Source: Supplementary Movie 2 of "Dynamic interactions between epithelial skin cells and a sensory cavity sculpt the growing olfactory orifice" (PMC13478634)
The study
The olfactory orifice (the future nostril) is a hole that opens in the skin epithelium above the olfactory placode at about 28-34 hours post-fertilization (hpf). The authors use live imaging, laser ablation, drugs and tissue-specific perturbations in zebrafish embryos to study what controls its size and shape after opening.

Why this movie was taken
It is part of the basic description of the skin in untreated embryos. A living, anaesthetised Tg(krt4:lynGFP) embryo, with GFP on the membranes of peridermal (surface) skin cells, is filmed from 32 to 46 hpf. After a title card there are two panels. Left: raw maximum projection with inverted grey levels, so membranes look dark; the magenta arrowhead points to the orifice. Right: semi-automatic, manually corrected segmentation of the same field, with cell contours as white lines; the filled white area appears to be the orifice. Dorsal view, anterior up, lateral left (as in the matching figure). The printed clock is in minutes and reads 850 min at the end; the interval is probably 10 min. Scale bar probably 20 µm, as in the matching figure.

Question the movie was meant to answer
How do the orifice and the skin cells around it behave over this period?

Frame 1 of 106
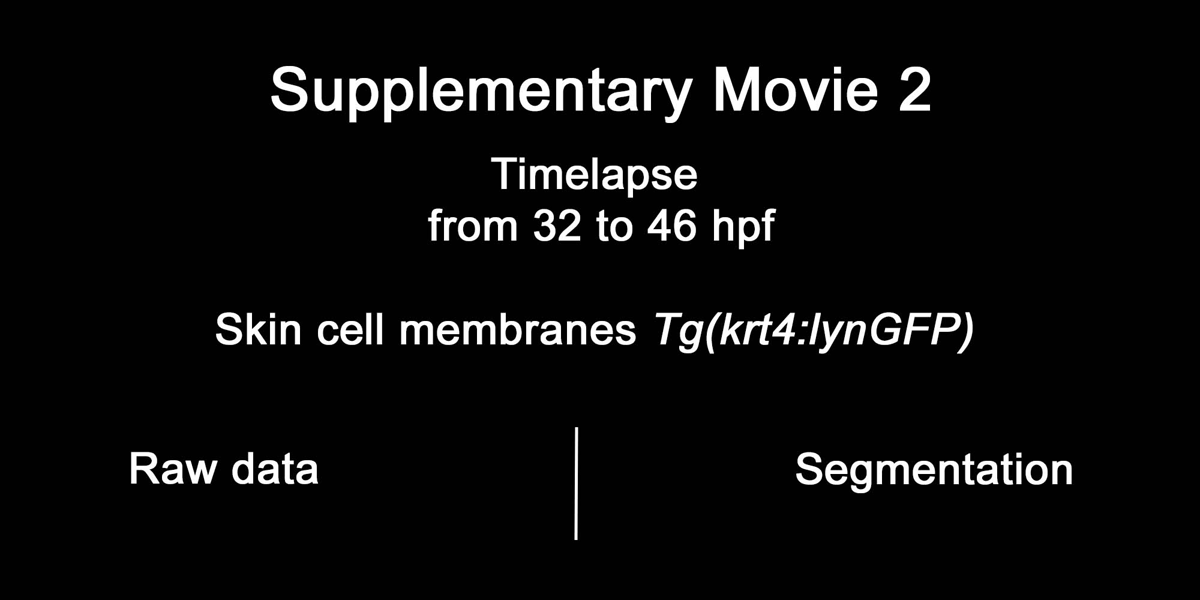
The periderm is the outermost skin layer of the zebrafish embryo, a sheet of thin, flat cells sealed to one another by tight and adherens junctions over the basal epidermis. Above each olfactory placode this barrier has to open so that odorants in the water can reach the sensory neurons beneath. The resulting orifice, the future nostril, is a discontinuity that the living epithelium must keep open, whereas embryonic skin normally closes wounds quickly, often with an actomyosin cable and crawling cells. Its size and shape should therefore depend on tension and rearrangement among the rim cells, on stretch, growth or division in the surrounding skin, and probably on mechanical links to the placode below.

In Tg(krt4:lynGFP) embryos, the krt4 promoter drives membrane-anchored GFP in peridermal cells, so the label outlines these cells but reports neither tension nor myosin activity, and it leaves the placode neurons unseen. The untreated embryo will show how the rim and its neighbours behave from 32 to 46 hpf. This frame is only the title card and shows no tissue yet. Since opening occurs at about 28–34 hpf, the orifice has probably just formed or is still opening when filming begins.

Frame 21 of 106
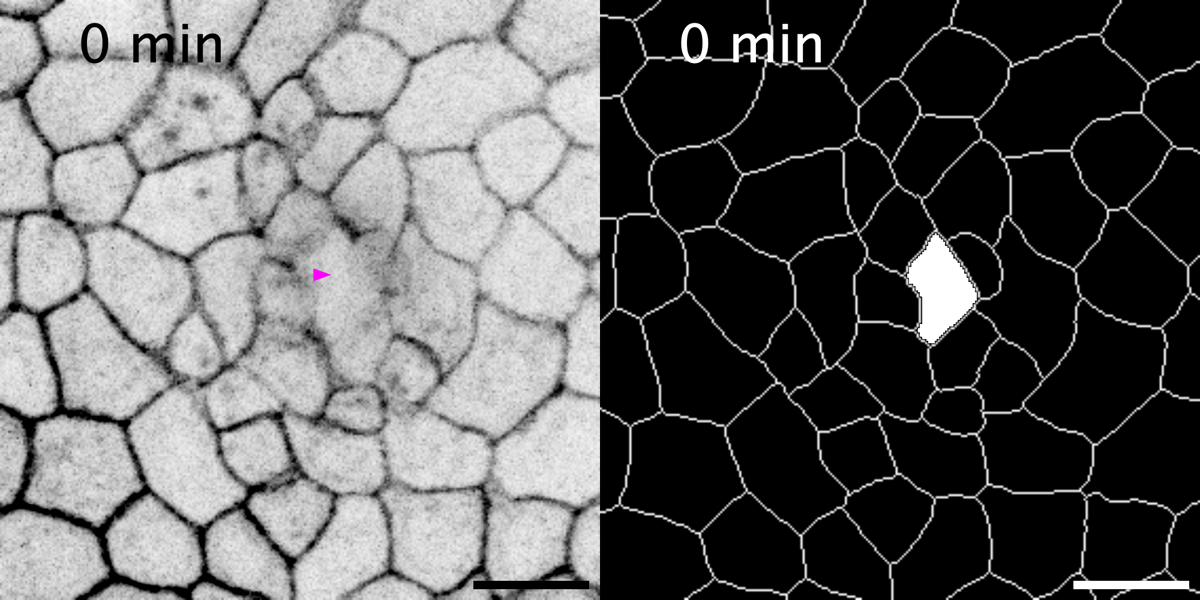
The periderm has already opened at 0 min (32 hpf), so the movie begins after the first breach and cannot show how it formed. The orifice is a single gap about the size of one small skin cell, roughly 20 by 12 µm if the bar is 20 µm, longer from anterior to posterior and angular. Around it the periderm is a continuous sheet, with about seven cells meeting the gap. Several rim cells and near neighbours are smaller than the broad polygonal cells farther out, which may reflect local division or constriction; one time point cannot separate these.

The angular outline suggests that a strong, uniform contractile ring is not yet rounding the rim, though shape alone does not measure tension. Rim membranes look diffuse in the raw projection, probably because the cells slope down toward the placode and their lateral faces overlap, so the exact edge relies partly on the manual segmentation.

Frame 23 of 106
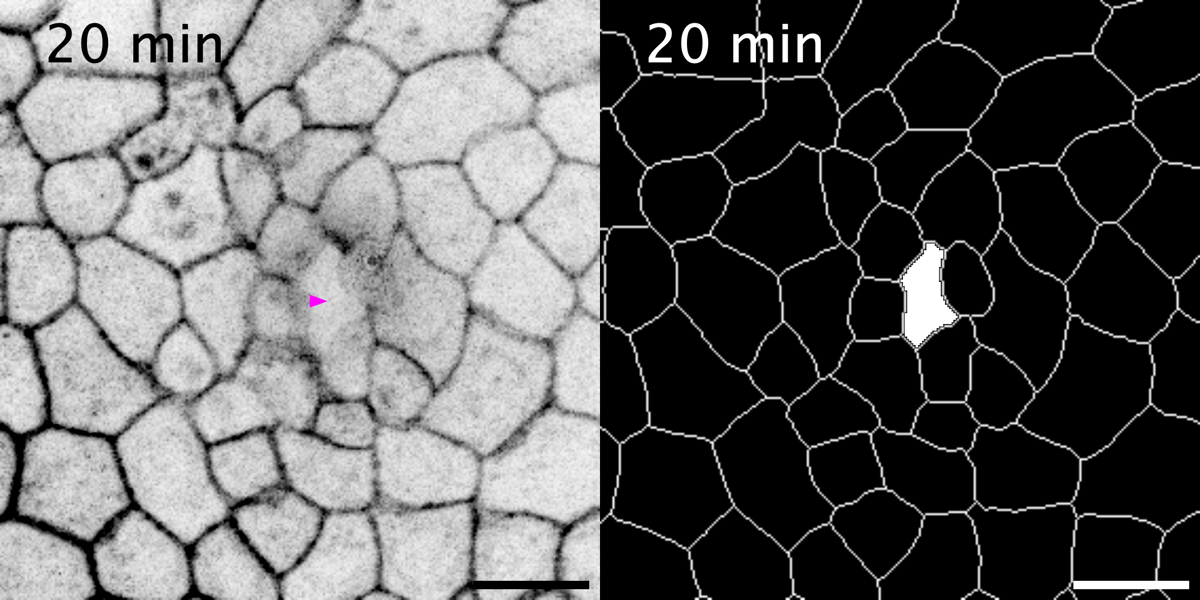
The orifice stays open but narrows, mainly across its mediolateral axis, from about 12 to 9–10 µm at its widest, while its length barely changes; its traced area falls by about a quarter. A small medial rim cell bulges into the gap and indents the outline. This suggests that individual rim cells reshape the opening unequally rather than a purse-string closing it evenly. With such a faint rim some of the change could be tracing error, so it does not yet show a lasting trend.

A clearer change occurs anterolateral to the orifice, where a peridermal cell appears to be dividing. Its lynGFP puncta already form two groups at 0 min and lie farther apart at 10 min; by 20 min the cell has become two-lobed, with a dense group at each end and a punctate neighbour pressing in at the waist. This fits late mitosis and cytokinesis, although no chromosome marker shows it and a dying, contracting cell has not yet been excluded. The sheet stays sealed around it, and most other cells keep their neighbours as the whole field shifts together.

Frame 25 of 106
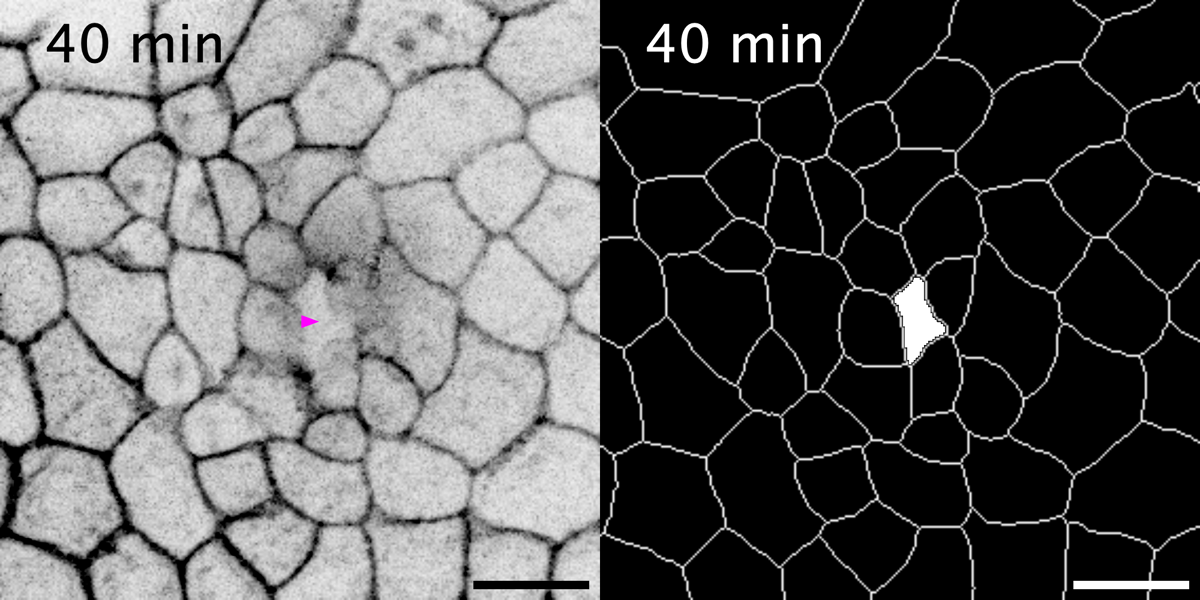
The periderm is adding cells close to the orifice. By 30 min the two-lobed anterolateral cell has become two small, rounded cells with clear membranes that touch only at a corner, and both remain in the sheet at 40 min, which fits division rather than cell removal. The larger punctate cell beside it follows: its puncta form two groups at 30 min, and at 40 min a narrow wedge and a small cell replace it, barely touching, with one of the first pair's daughters pushed between them. The paired puncta may be lynGFP-bearing endosomes gathered near spindle poles, as RAB5 endosomes do when cultured human cells enter mitosis [PMC6163544]. An anterior cell with similar puncta at 40 min may divide next.

The orifice meanwhile shrinks, mostly in one step between 20 and 30 min, when its length falls from about 18 to 15 µm; by 40 min its area is about half that at 0 min. Its concave, angular sides still argue against a uniform purse-string. Nearby divisions could locally relax or crowd the sheet, but their timing alone does not link them to the shrinkage.

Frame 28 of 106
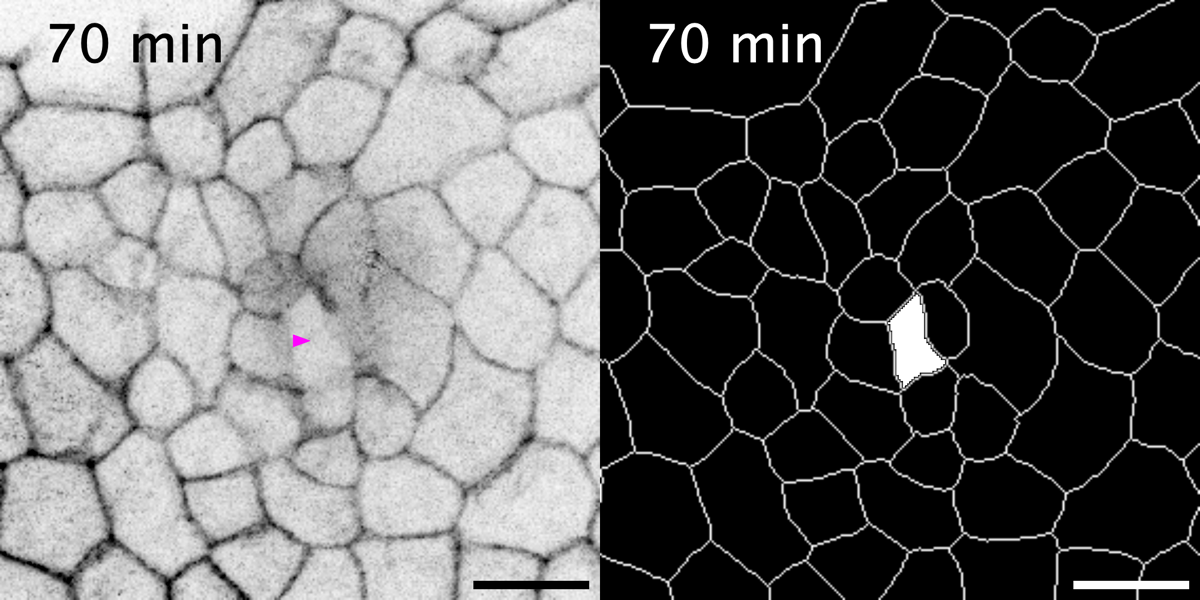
The periderm completes another division, and the orifice stops shrinking. The anterior cell flagged at 40 min has two separated groups of puncta at 50 min and is replaced by two small, punctate cells at 60 min. At 70 min both remain in the sheet, barely touching as neighbours close in between them. This successful prediction strengthens the reading of puncta as a sign of division, and suggests that the flanking cells quickly take over much of the new interface, perhaps because daughter cortices are tense.

The orifice reaches its smallest so far at 50 min, about 14 by 8 µm and half its area at 0 min, then measures about 16 by 10 µm at 60–70 min. The earlier shrinkage is therefore not continuing toward closure, though the regain is small enough to include tracing error. The medial and anterolateral rim cells look rounder while the gap stays angular, so local cell reshaping still explains the rim better than a uniform ring. Membrane signal fades everywhere at 70 min, which should not be read as junction loss.

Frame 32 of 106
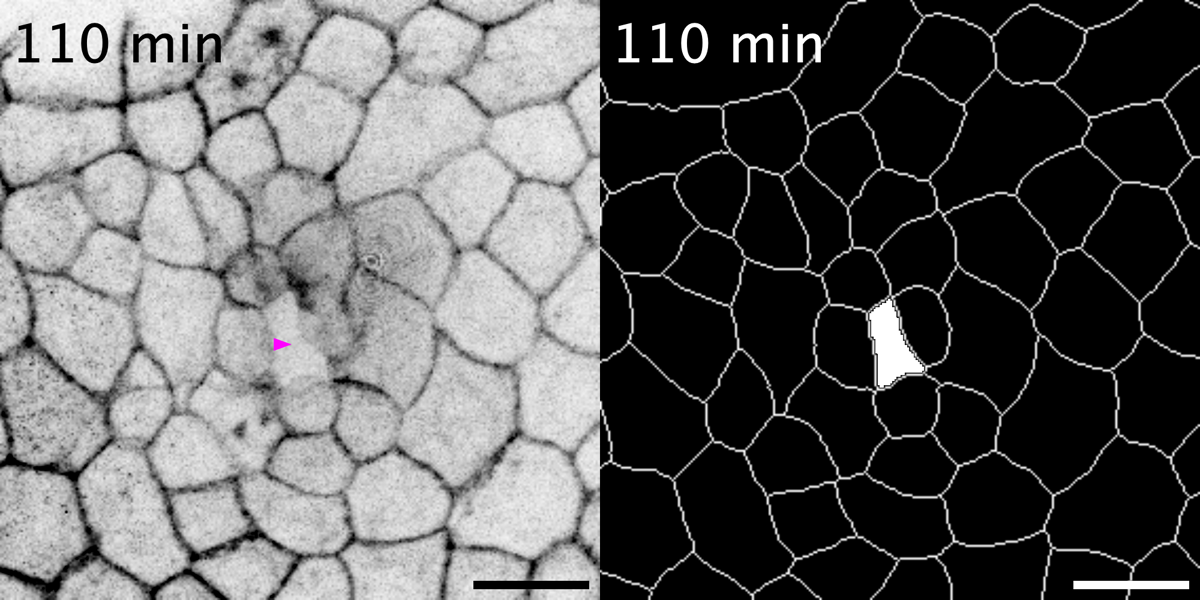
The orifice holds a fairly stable size while its outline changes, so the rim is being remodelled without net closure. Its length dips from about 16 to 14 µm by 80–90 min, then returns to about 15 µm by 100–110 min, a swing close to tracing error. The gap is now a wedge, narrow anteriorly and broader posteriorly, because the medial rim cell still bulges into it and the anterolateral rim cell contributes a shorter edge. That concave side suggests a balance of local cell tension and pressure rather than a dominant purse-string.

The surrounding sheet keeps remodelling. A small anterolateral cell, probably a daughter of the earlier divisions, has spread into a broader polygon, consistent with flattening after mitosis. By 110 min, separated dense puncta appear in an elongated anterior cell and in a cell just posterolateral to the orifice. By the earlier pattern both may divide next; the second would test whether division beside the rim deforms the opening.

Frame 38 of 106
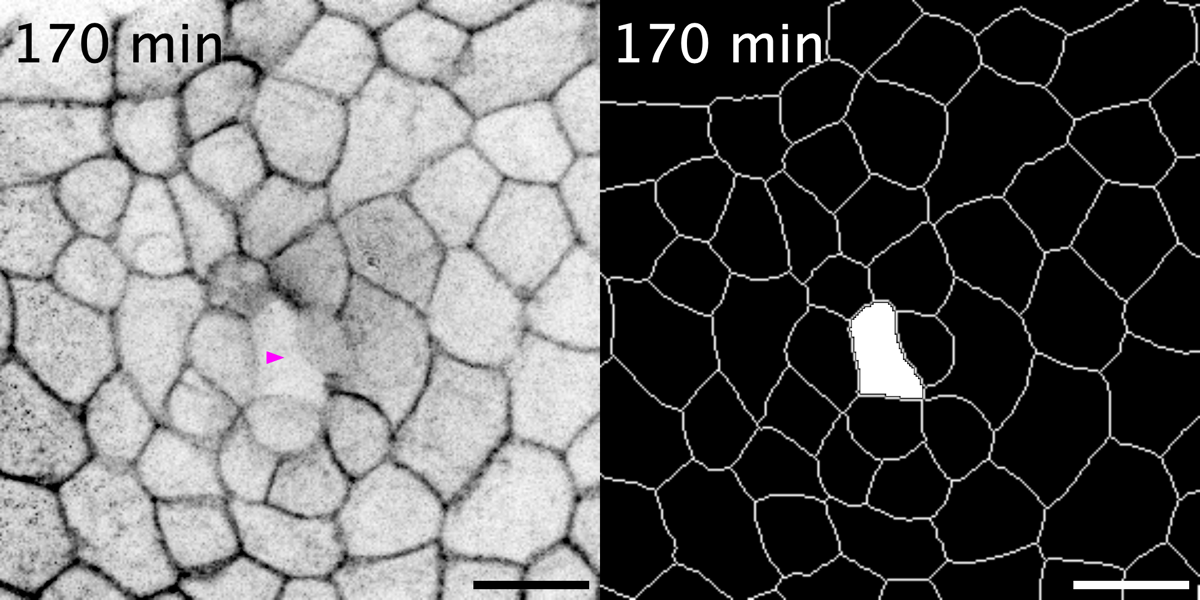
The periderm divides immediately beside the orifice, and the opening regains the area it lost earlier. The punctate posterolateral cell persists at 120 min and is replaced at 130 min by two small punctate cells. Both stay in the sheet, then lose their puncta and spread into broader polygons by about 150–170 min, consistent with re-flattening after mitosis. The elongated anterior cell had already split by 120 min, so both predictions held.

The orifice remains about 15–17 µm long, but its greatest width rises unevenly from about 9 to 12 µm, so its area nearly doubles and at 170 min is back to its 0-min value. Its lateral edge moves outward and its narrow anterior end broadens, while the medial rim cell still bulges in. Much of the gain comes in two steps, at 110–130 min around the division and again at 160–170 min without a new one. Division at the rim is therefore compatible with an open, widening hole; local relaxation could help, but one coincidence cannot show cause. The outline is wedge-shaped, briefly curved at 160 min, then wedge-like again, so that rounding was probably flicker or tracing rather than a ring tightening.

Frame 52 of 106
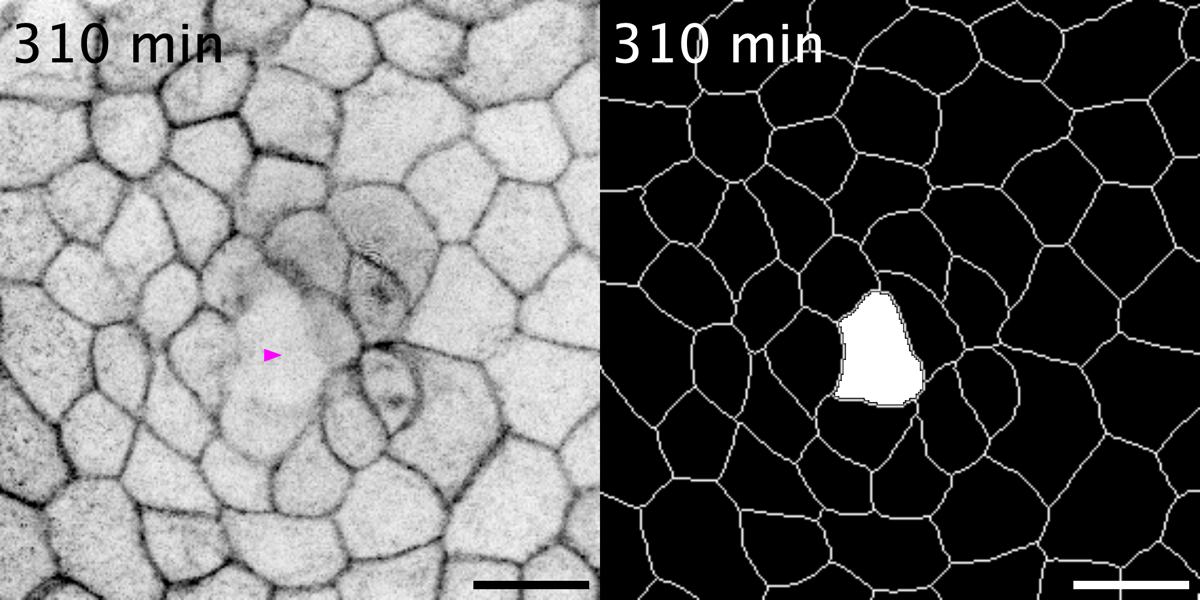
The orifice now enlarges past its starting size, lengthening first and widening later. Its length rises from about 16–17 to 21 µm between 170 and 220 min and then stays near 20–21 µm. The broadening comes mainly between 240 and 270 min, from about 12 to 15 µm, as the lateral edge loses its inward bulge and the medial edge straightens. By 310 min the opening is roughly triangular and its area is about 200 µm², half as large again as at 170 min, so the rim cells' tension and pressure have probably shifted without forming a rounding ring.

Divisions continue one cell back from the rim. A punctate cell lateral to the orifice at 240 min becomes two small cells by 260 min, with a neighbour pushed between them. A medial cell gathers its puncta into a dense bar at 280 min, splits them into two groups at 290 min and is two small cells by 300 min, again touching only at a point. The lateral division coincides with the broadening and could locally relax the sheet, but the lengthening came before it. Tissue stretch or pull from the placode remain possible; neither is visible here.

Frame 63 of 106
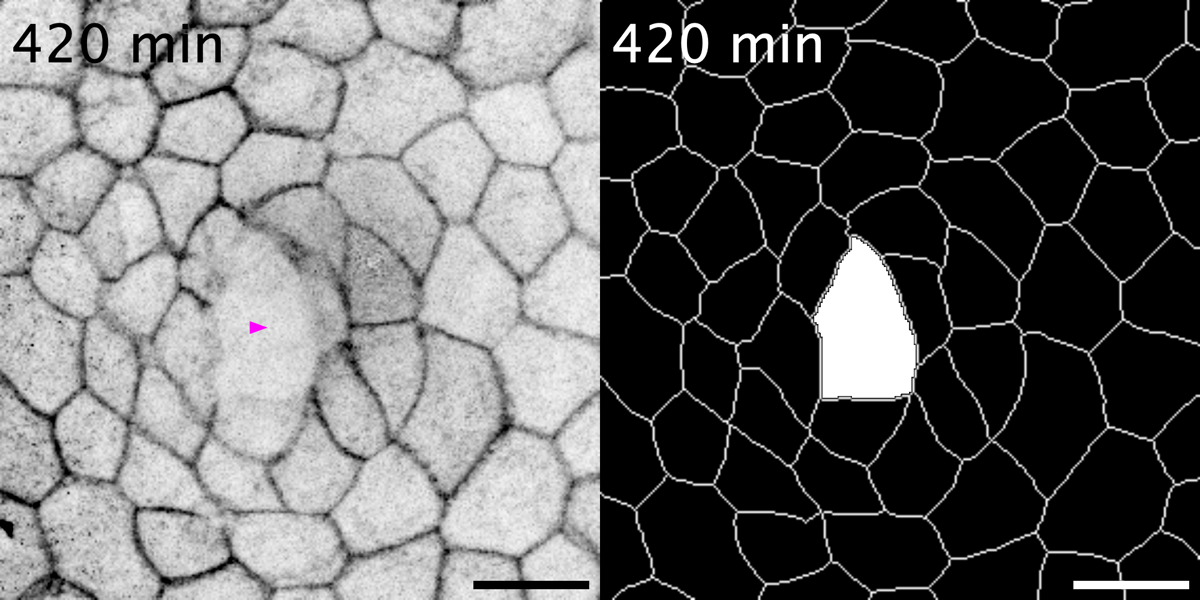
The periderm opens the orifice much further, mainly by extending it anteriorly. Its length goes from about 20 to 28 µm and its greatest width from 15 to 18 µm, so its area grows by about 70%, nearly twice as fast as before. Growth is unsteady: the traced opening shortens at 360 min, regains its length by 380 min, then lengthens clearly between 400 and 420 min. Measured against distant skin, which itself shifts anteriorly by about 3 µm, the anterior tip advances about 6 µm, the lateral edge 3 µm and the posterior edge 2 µm, while the medial edge does not advance. The anterior neighbours move out only 1–2 µm, so the anterior and anterolateral rim cells narrow beside the advancing tip. The force, or the compliance of these cells, is therefore probably uneven around the rim; placode pull or tissue stretch could cause this.

The recently divided pairs, one lateral and one medial to the orifice, lose their puncta and spread into polygons, without a clear new division at the rim. This weakens any simple link between division and widening. The outline is mostly rounder than before until about 410 min but ends pointed, and the straight, square posterior corners may be tracing, so neither reveals rim tension.

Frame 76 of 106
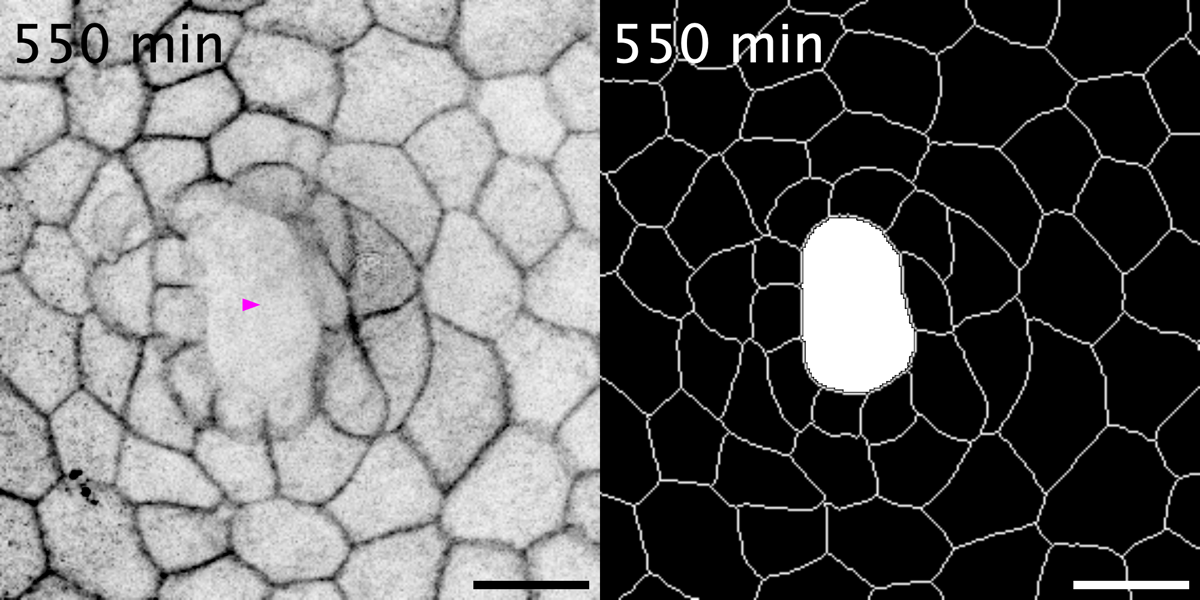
The rim cells themselves now divide, one after another, while the orifice widens at its anterior end. The anterior rim cell shows two dense groups of puncta at 470–480 min and is two cells by 490 min. The lateral rim cell gathers a dense bar at 480 min, splits its puncta to opposite ends at 490 min and has divided by 500 min. The anterolateral rim cell follows, two cells by 510 min, and at 540–550 min a new membrane splits the broad posterior rim cell into two rounded lobes, very probably a fourth division though its puncta are faint. The border rises from six cells to about ten, and the average rim cell shrinks from about 140 to 85–90 µm².

The orifice changes little between 440 and 480 min, then its pointed anterior end becomes broad and rounded by 510 min. By 550 min it measures about 30 by 20 µm, against 28 by 18 µm at 420 min, with about 40% more area because the wedge has filled out. The broadening coincides with the anterior and anterolateral divisions, which may relax or rearrange that part of the rim, but overall area grows no faster than in the previous, division-poor interval, so cause remains open.

The smoother outline would fit tension along the rim, but the hole grows, so any such tension is not closing it. More distant cells barely rearrange.

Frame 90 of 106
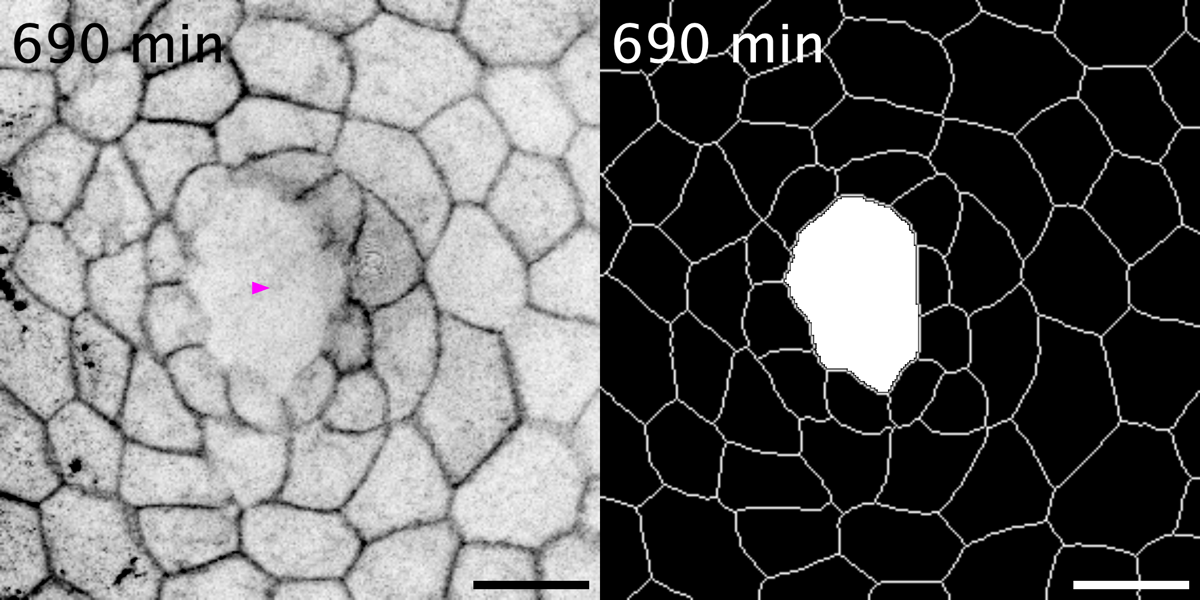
The periderm keeps enlarging the orifice while another rim cell divides, on the medial side. That cell is elongated at 550 min and gathers puncta at 570 min; by 600 min two small rounded cells replace it, one on the rim and one that comes to lie just behind it. Both remain in the sheet at 690 min with fewer puncta, which fits division better than extrusion. Because only one daughter keeps a place on the border, the rim stays at about ten cells; with the four earlier splits, nearly every cell that bordered the hole at 480 min has now divided.

The opening lengthens from about 30 to 34 µm by 600 min, then changes little apart from a brief high at 620 min. It fluctuates around 20–22 µm wide between 580 and 640 min, then broadens to about 24 µm by 650–680 min as the anterior half widens and the lateral edge moves outward. Because this follows the medial division and lies largely on the opposite side, local relaxation there is not a sufficient explanation; outward pull or more compliant rim cells remain possible.

Posterior rim cells bulge into the gap, leaving a scalloped edge. The smooth outline at 550 min was therefore transient, and rim tension is probably still uneven. Farther cells mostly keep their neighbours.

